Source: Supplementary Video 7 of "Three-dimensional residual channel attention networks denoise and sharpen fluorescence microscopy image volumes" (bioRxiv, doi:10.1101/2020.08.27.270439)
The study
The authors adapt a neural network, RCAN, to 3D image volumes and test it on several kinds of fluorescence microscopy data. For this part, the network was trained on matched low-signal confocal and STED volumes of fixed mouse embryonic fibroblasts stained with SiR-DNA, then applied to live cells.

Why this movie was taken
To try the fixed-cell model on fast, low-light recordings of live cells, followed over time to capture cell division. Live mouse embryonic fibroblasts are stained with SiR-DNA, a far-red DNA dye, shown in grey (brighter means more signal). No other structure is labelled. Left: raw resonant confocal data. Right: RCAN prediction computed from the same data, so it is not a separate recording. Both are maximum intensity projections of volumes taken every 58 s; the printed clock runs from 0 to 2668 s. Scale bar 5 µm.

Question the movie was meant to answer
How do the labelled DNA and its shape change over time in these cells, and how does their appearance compare between the raw data and the network output?

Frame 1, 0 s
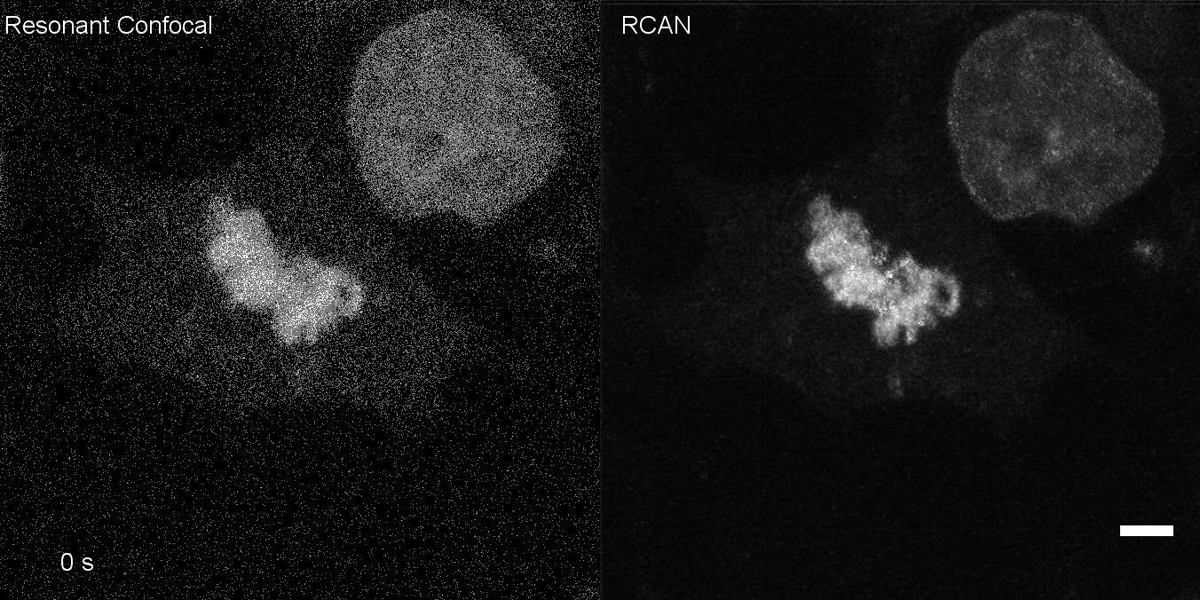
Two neighbouring fibroblasts are in different phases of the cell cycle, and SiR-DNA, which binds the minor groove of DNA, reports how tightly each packs its genome. The interphase cell keeps its chromatin decondensed in a smooth-edged nucleus about 20 µm across, dim and fairly even, with darker patches that are probably nucleoli. The mitotic cell has compacted its chromosomes into a much brighter, lumpy band about 17 µm long, with no nuclear outline around it. Faint dye in its cytoplasm roughly reveals the cell body, with the chromosomes near the middle.

In mitosis generally, condensin compacts the chromosomes, spindle microtubules capture their kinetochores and gather them at the equator, and the checkpoint delays sister separation until all are attached. The spindle is unlabelled here, so its action must be inferred from the DNA.

The bent, ragged band, with protruding arms and a loop at one end, fits late prometaphase or an early, uneven metaphase. A faint spot off the band could be a stray chromosome or unrelated dye. The movie will test whether this cell aligns and divides its chromosomes. The raw data support the band and loop; finer grain appears only in the RCAN prediction and needs caution.

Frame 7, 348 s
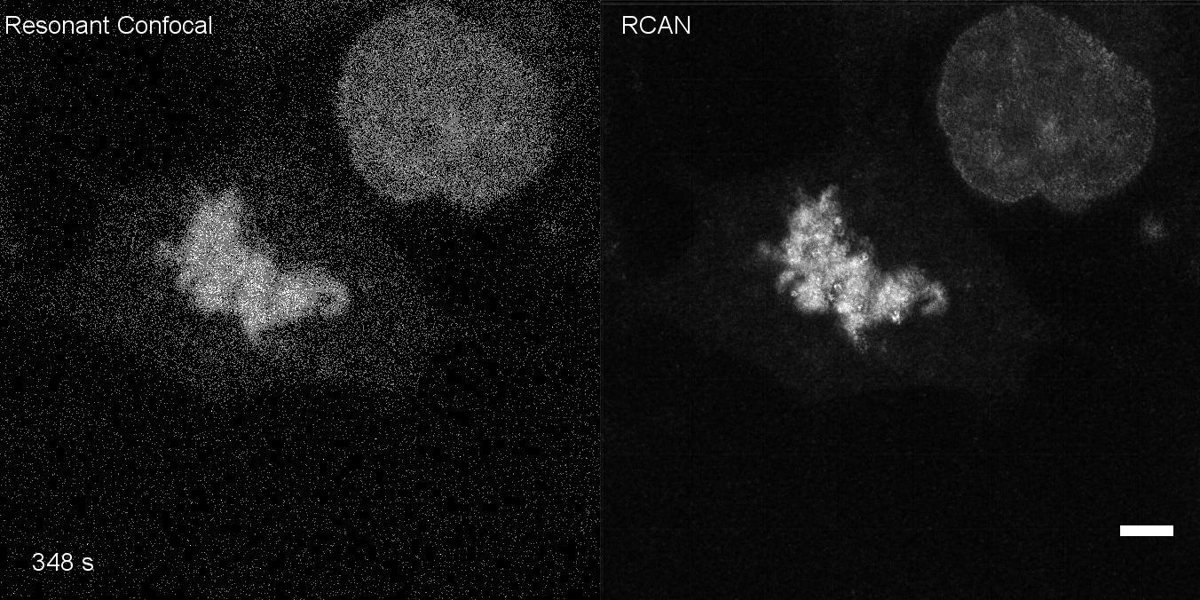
The mitotic cell is still gathering and holding its chromosomes, and no sister separation is visible after nearly six minutes. The faint spot beside the band now reads as a chromosome or long arm off the plate: at 58 s it is a rod about 5 µm long with a dim stretch leading back to the band and a second, shorter rod beside it, visible in the raw data too. It fades over the next two minutes and is gone by 232 s. It may have congressed into the main mass, by motor transport or kinetochore-microtubule pulling, but no frame catches it joining. Because it dims while still outside the mass, leaving the imaged volume is at least as likely.

The band stays bent while its arms keep changing. The end opposite the loop spreads into splayed projections, and the loop opens into a hook by 290 s. Kinetochore forces and polar ejection forces on the arms could produce this restlessness, which suits prometaphase better than a settled metaphase plate. An active checkpoint would explain the delay, though it is not reported here.

The neighbour remains in interphase, its nucleus intact but more notched on the side facing the mitotic cell.

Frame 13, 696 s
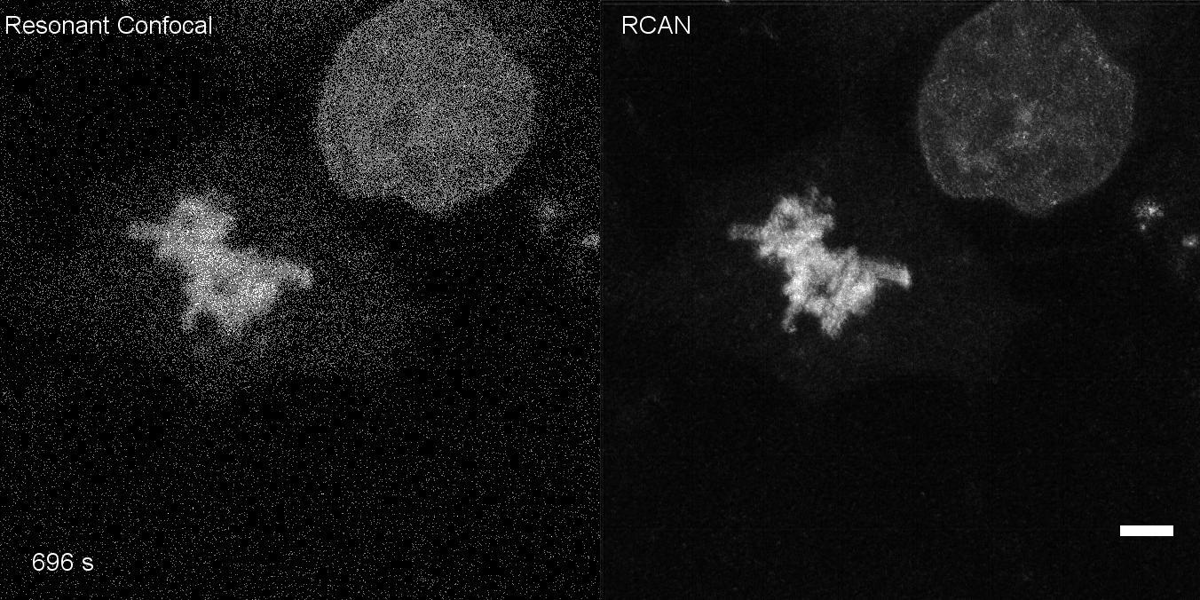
The mitotic cell still holds its sister chromatids together, and its chromosomes keep shifting without settling into a flat plate. The mass draws into a straighter band around 464–522 s, then bends again, and by 696 s it has gaps and a narrow waist, visible in the raw data too. It still spans about 17 µm, so alignment has made little net progress, which fits prolonged prometaphase.

The earlier loop now reads as a probable flexible chromosome arm: from 406 s it projects as a rod, curls, and straightens again by 696 s. A second arm persists at the opposite end. Mouse chromosomes generally carry their centromere near one end, so kinetochores could be anchored in the mass while long arms swing outward, pushed by chromokinesins or dragged by cytoplasmic flow. Neither the kinetochores nor the spindle is labelled.

The neighbour stays in interphase, and its notch becomes shallower. Both cells shift the same way, so part of the chromosome displacement is probably shared drift rather than spindle movement.

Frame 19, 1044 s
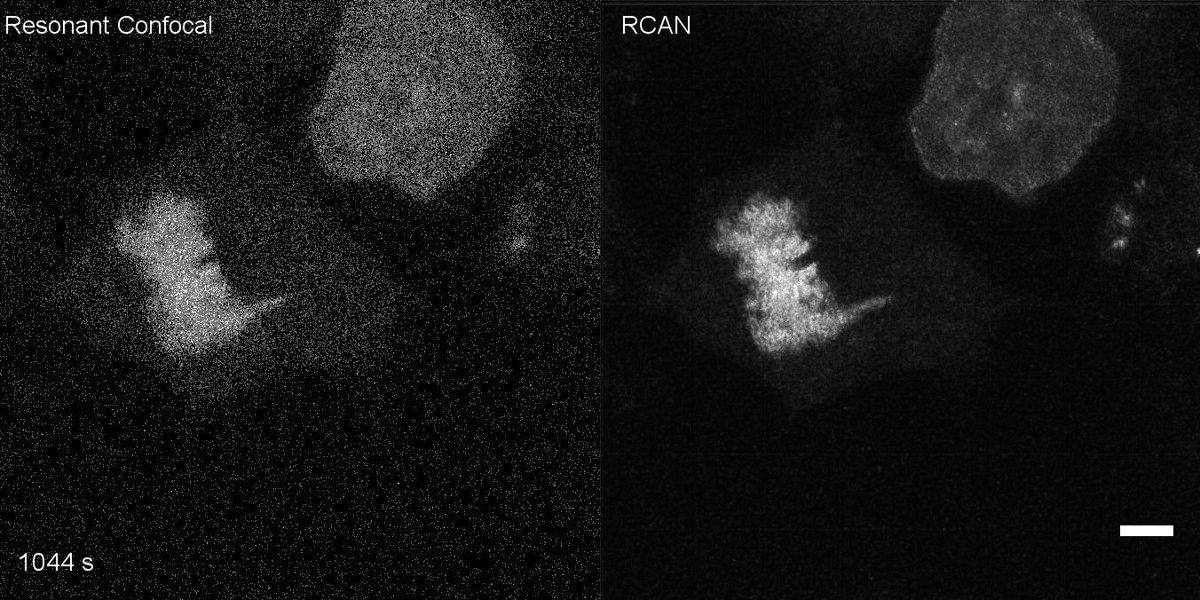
The mitotic cell is pulling its chromosomes into a more compact plate, so alignment now seems to be progressing, with sisters still not visibly separated. The waist and gaps close by 870 s, and the mass is tightest at 928 s, about 15 µm long and 6 µm wide, its projected area down by about a fifth from 696 s. The arm at the end away from the long rod shortens unevenly and merges into the mass by 1044 s. As more kinetochores become bi-oriented, balanced pulling would probably draw the chromosomes to the equator like this.

After 928 s the bar widens again to about 7 µm and turns by about 20 to 25 degrees, suggesting spindle rotation or tilt beyond shared drift. Its broadening and combed edge in the last frame could reflect tilt or the first sister separation; no gap divides it.

The long rod persists in the raw data, now tapering and steeply angled to the plate. It may be a trailing arm, or a chromosome still tethered toward one pole, which could keep the checkpoint active. A small faint body also lies outside the plate at 986 s alone, in both views. It could be an arm tip or chromosome passing through the imaged depth, so the projection may not show every chromosome. The neighbour remains in interphase.

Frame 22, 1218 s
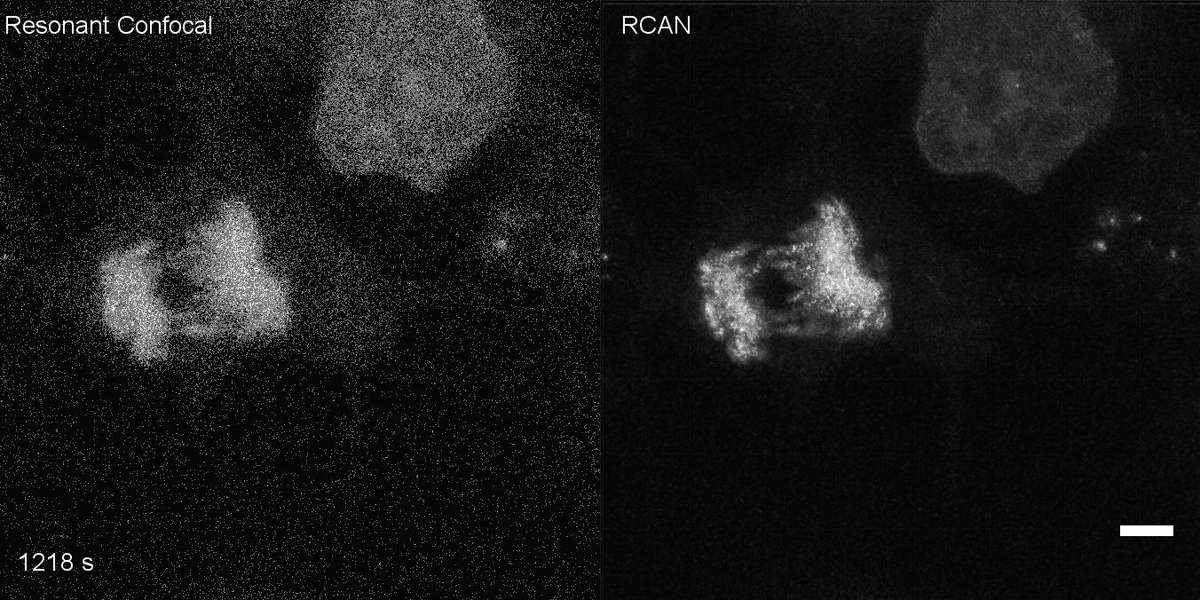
The mitotic cell has entered anaphase and is pulling its sister chromatids apart. The chromosome mass is still one broad, undivided body at 1102 s. By 1160 s dark gaps split it into two sets already about 7 to 8 µm apart, and by 1218 s they are about 10 to 11 µm apart, roughly 3 µm/min. At that speed 7 to 8 µm would take more than two minutes, so separation may have begun before 1102 s, with the two sets overlapping in the projection of a tilted spindle; the broadening at 1044 s could therefore be its start as well as tilt. In mitosis generally, satisfying the checkpoint lets APC/C trigger separase to cleave cohesin, so sisters part almost together.

The long rod shortens and curls by 1102 s, then is no longer distinct, so it did not prevent anaphase; it was probably a flexible arm or a chromosome that attached late.

Strands still span the gap at both edges, visible in the raw data too. Long arms trailing behind near-terminal centromeres could produce these, but unresolved chromatin bridges remain possible. The dye is one possible cause: in human cells SiR-DNA under imaging light entangles sister arms and produces severe anaphase bridges (PMC10509460). The neighbour stays in interphase.

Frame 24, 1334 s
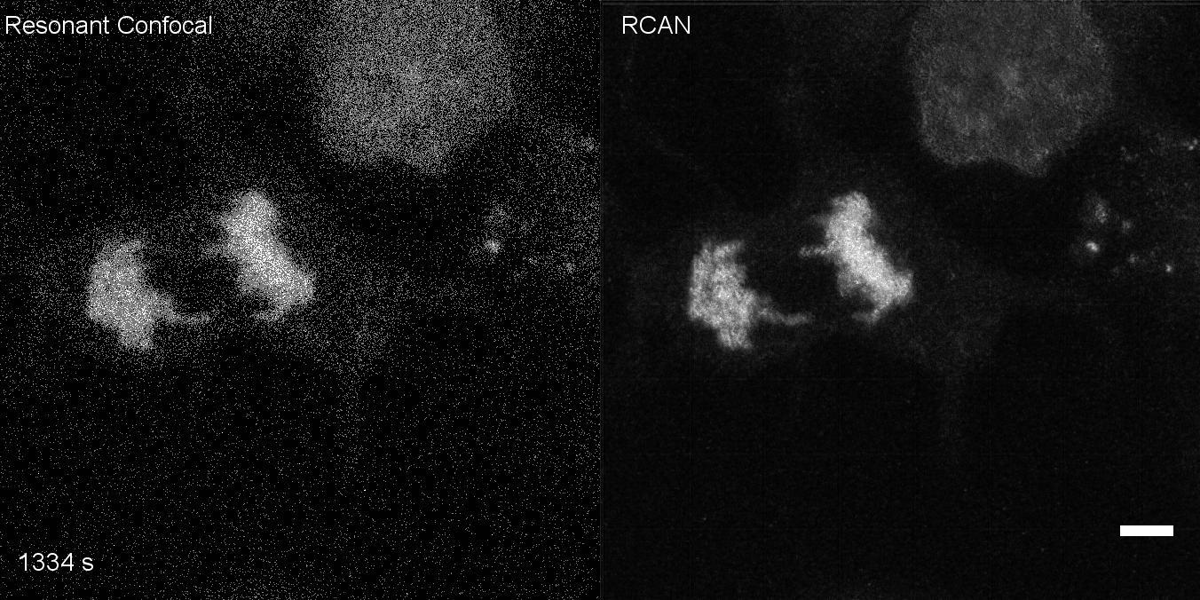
The mitotic cell completes the visible separation of its sister chromatids, moves into later anaphase and begins to pinch between the two sets. They go from about 10.5 µm apart to roughly 12.7 µm at 1276 s and 14 µm at 1334 s, averaging near 1.7 µm/min, a little over half the earlier rate. Kinetochore-microtubule shortening (anaphase A) and spindle elongation (anaphase B) probably both contribute, but the poles are unlabelled, so their shares cannot be separated.

The connecting strands part in sequence. The upper ones are open by 1276 s, while one lower strand still spans the gap; by 1334 s it too is interrupted, leaving a tail about 5 µm long on one set and a short hook on the other, both visible in the raw data. This favours long trailing arms whose ends were the last to disentangle, perhaps with topoisomerase II's help, over persistent chromatin bridges, though a thread too thin to detect could remain.

Faint dye in the cytoplasm shows the cell outline, which by 1334 s dips inward on both sides between the sets, leaving a waist about 10 µm wide. This is probably an early cleavage furrow, in the place where the spindle midzone generally directs RhoA and actomyosin to contract. Narrow tails of cytoplasm stay behind where the cell edge has drawn in, probably retraction fibres. The neighbour remains in interphase.

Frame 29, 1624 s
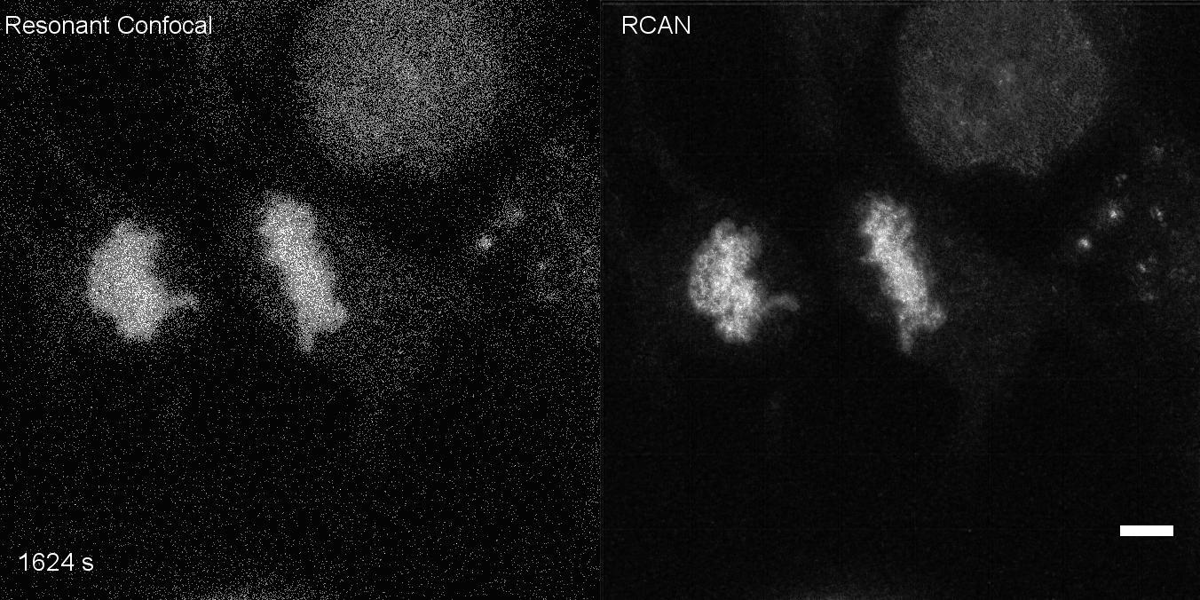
The dividing cell pinches its cytoplasm in two while it passes from late anaphase toward telophase. Faint cytoplasmic dye shows clefts deepening from both sides between the chromosome sets: the cytoplasm joining them narrows from about 10 µm at 1334 s to 6 µm at 1450 s and 3 to 4 µm at 1508 s, and by 1566 s a dark gap separates two cell bodies, in the raw data too. This is cleavage furrow ingression, most of it within four minutes, generally driven by an actomyosin ring, though none is labelled. A thin intercellular bridge would be too faint to see, so final abscission is not shown.

Chromosome movement slows as this happens. The sets go from about 14 to 16 µm apart, roughly 0.5 µm/min or a third of the preceding rate, probably through residual spindle elongation or the daughters moving apart. The line joining them turns by about 10 degrees and the set nearer the neighbour turns with it, suggesting the division apparatus rotates as a unit.

Trailing arms are being drawn in: one set's tail shortens from about 5 to 3 µm and curls, the other's inner spike shrinks into the mass, and its hook swings from facing its sister to lying along its own set. Such freedom further weakens the case for a persistent bridge. Both sets remain bright and lumpy, so decondensation is not yet evident. The neighbour stays in interphase.

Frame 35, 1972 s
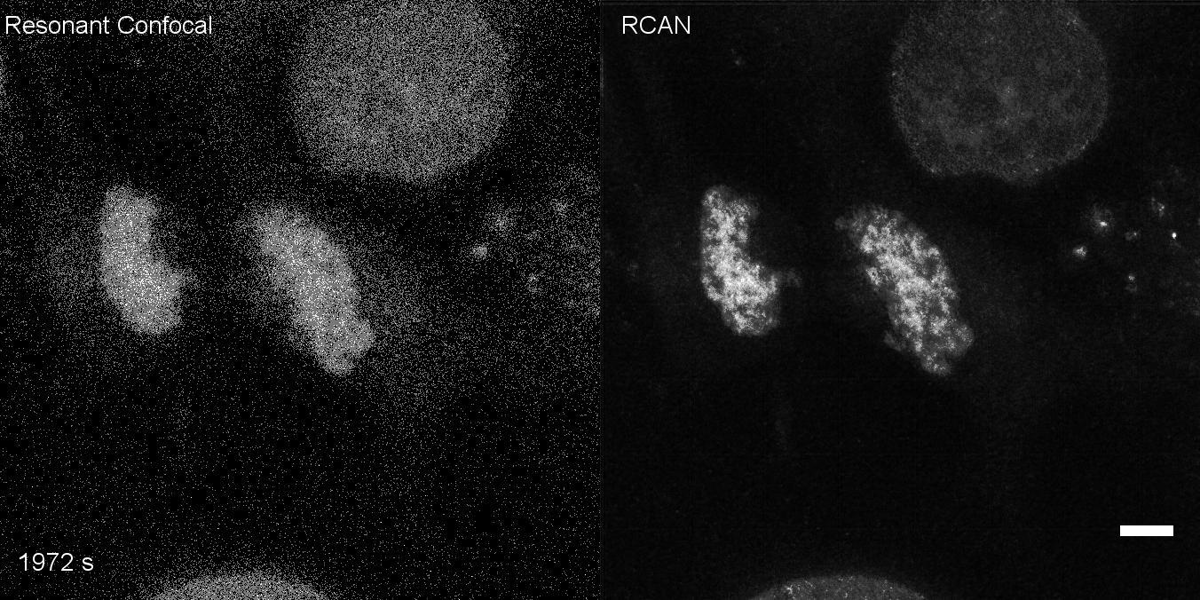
The daughter cells bring chromosome segregation to an end and seem to be starting to rebuild nuclei, which marks early telophase. The sets' centres still move from about 16 to 18 µm apart by 1740 s, then come back to about 17 µm at 1972 s, while the line joining them turns another 12 degrees or so. Anaphase elongation has therefore probably finished. Faint cytoplasm widens again along the border between the daughters, as if they were flattening out after cleavage, and this or the change in nuclear shape could explain the small return.

The set nearer the interphase neighbour broadens from about 5 to 6.5 µm, dims by nearly a fifth in the raw data and absorbs its hook into a smoother outline. The neighbour's nucleus does not dim over the same time, so bleaching is an unlikely cause. This suggests early chromatin loosening; in telophase generally, loss of Cdk1 activity permits decondensation and nuclear envelope assembly, but neither is labelled here. Its sister dims less and grows longer and narrower, so changing tilt probably contributes, and the daughters cannot be called asynchronous from shape alone. That sister's tail persists through 1914 s, then fades to a faint stub.

The coarse clumps and gaps in each set are sharpest in the RCAN prediction, but the smoothed raw data carry much the same pattern, so real chromatin unevenness underlies them even if their contrast is uncertain. The neighbour stays in interphase.

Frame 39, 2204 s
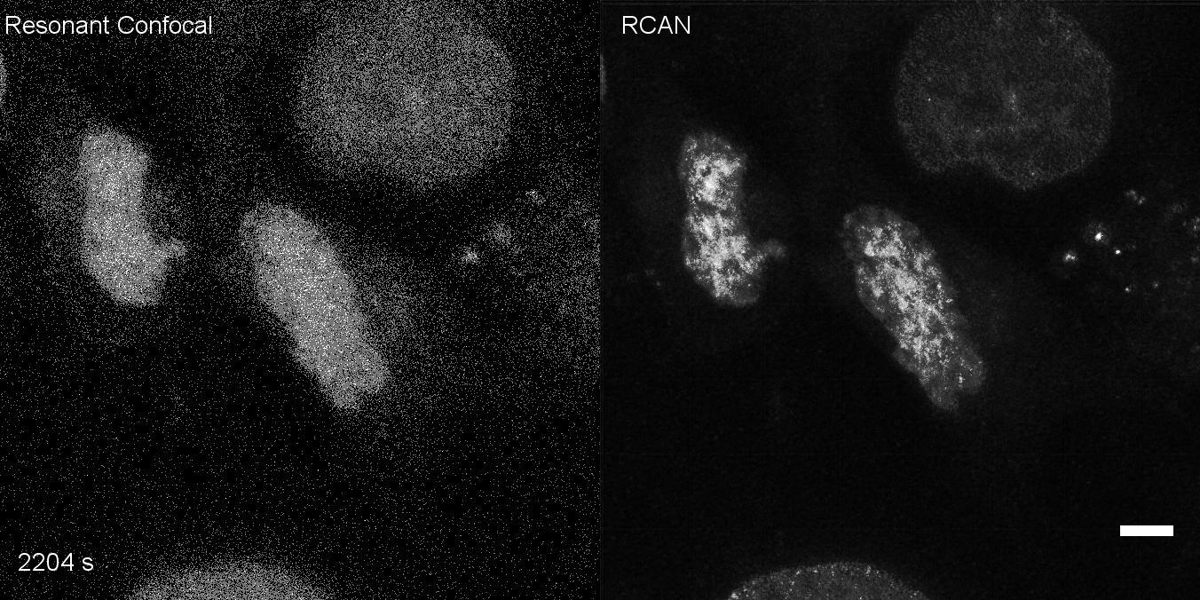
The daughter cells are probably well into telophase, with both chromosome sets expanding into young nuclei. In the raw data, the set nearer the interphase neighbour grows from about 17 × 6 to 20 × 7 µm and becomes a smoother oval. Its sister lengthens from about 14 to 17 µm without narrowing, and each gains roughly 40% in projected area. Simultaneous growth favours decondensation and nuclear import over tilt alone, though spreading and flattening of the cells could contribute. The RCAN prediction adds a dimmer margin around the bright clumps, which suits loosening chromatin but may be partly inferred.

The sets also part again, from about 17 to 20 µm, and their joining line turns roughly another 15 degrees. Most of the movement runs along the lengths of the nuclei, so the daughters slide past each other. With the furrow already closed, daughter-cell spreading or migration is a likelier driver than renewed chromosome pulling. In other cultured cells, daughters respread along retraction fibres toward the mother's former footprint (PMC7614879).

One daughter keeps a stub about 2 µm long that becomes clearer again, still pointing toward the sister, perhaps an arm that the new envelope will enclose. No visible thread of DNA crosses the gap.

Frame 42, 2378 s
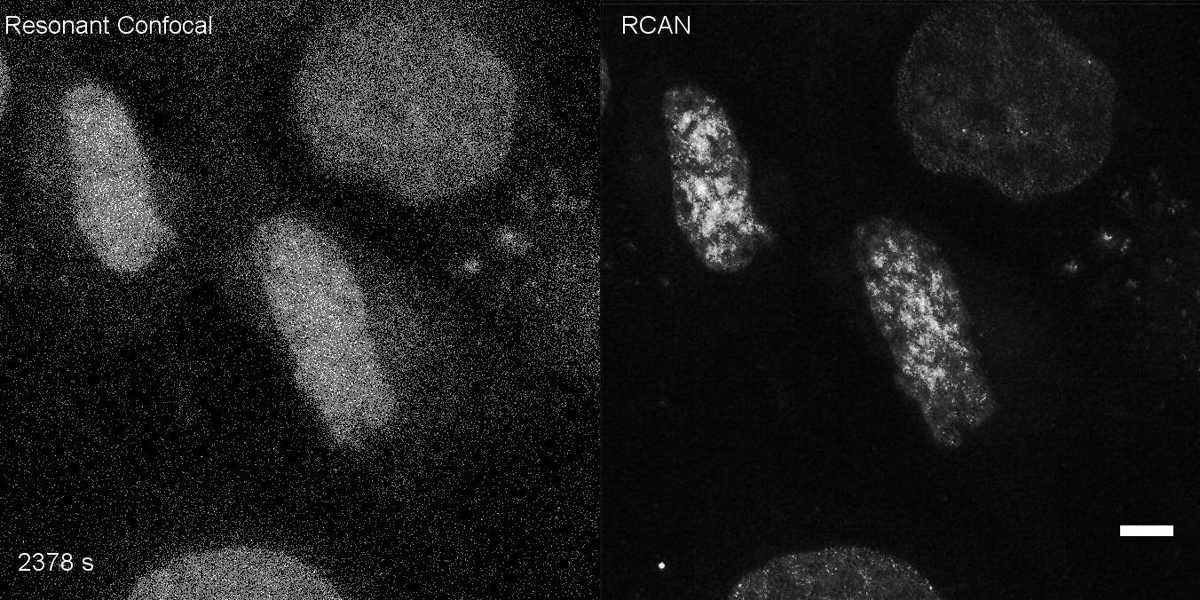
The daughter cells continue telophase while moving apart, and their young nuclei keep reshaping. The two sets go from about 20 to 24 µm apart, nearly all of it by 2320 s at close to 2 µm/min, and their joining line turns another 10 degrees or so. Much of this motion runs along the nuclei's lengths, so they slide past each other rather than retreating face to face. An anaphase spindle would mainly separate the sets at right angles to their plates, so daughter-cell spreading or crawling is the more likely driver, although the cell edges are now too faint to follow.

The daughter farther from the interphase neighbour straightens its bent chromatin into a smoother oval, widening by about 1 µm. Its protruding stub shortens to a low point on the nuclear edge, visible in the raw data too, perhaps as the nucleus swells around the last arm. Its sister widens more modestly and keeps a notched end. Dimmer margins and spaced clumps in the RCAN prediction suit partial decondensation, and the clump pattern recurs in smoothed raw frames. Both nuclei remain much brighter than the interphase neighbour's, so unpacking is incomplete.

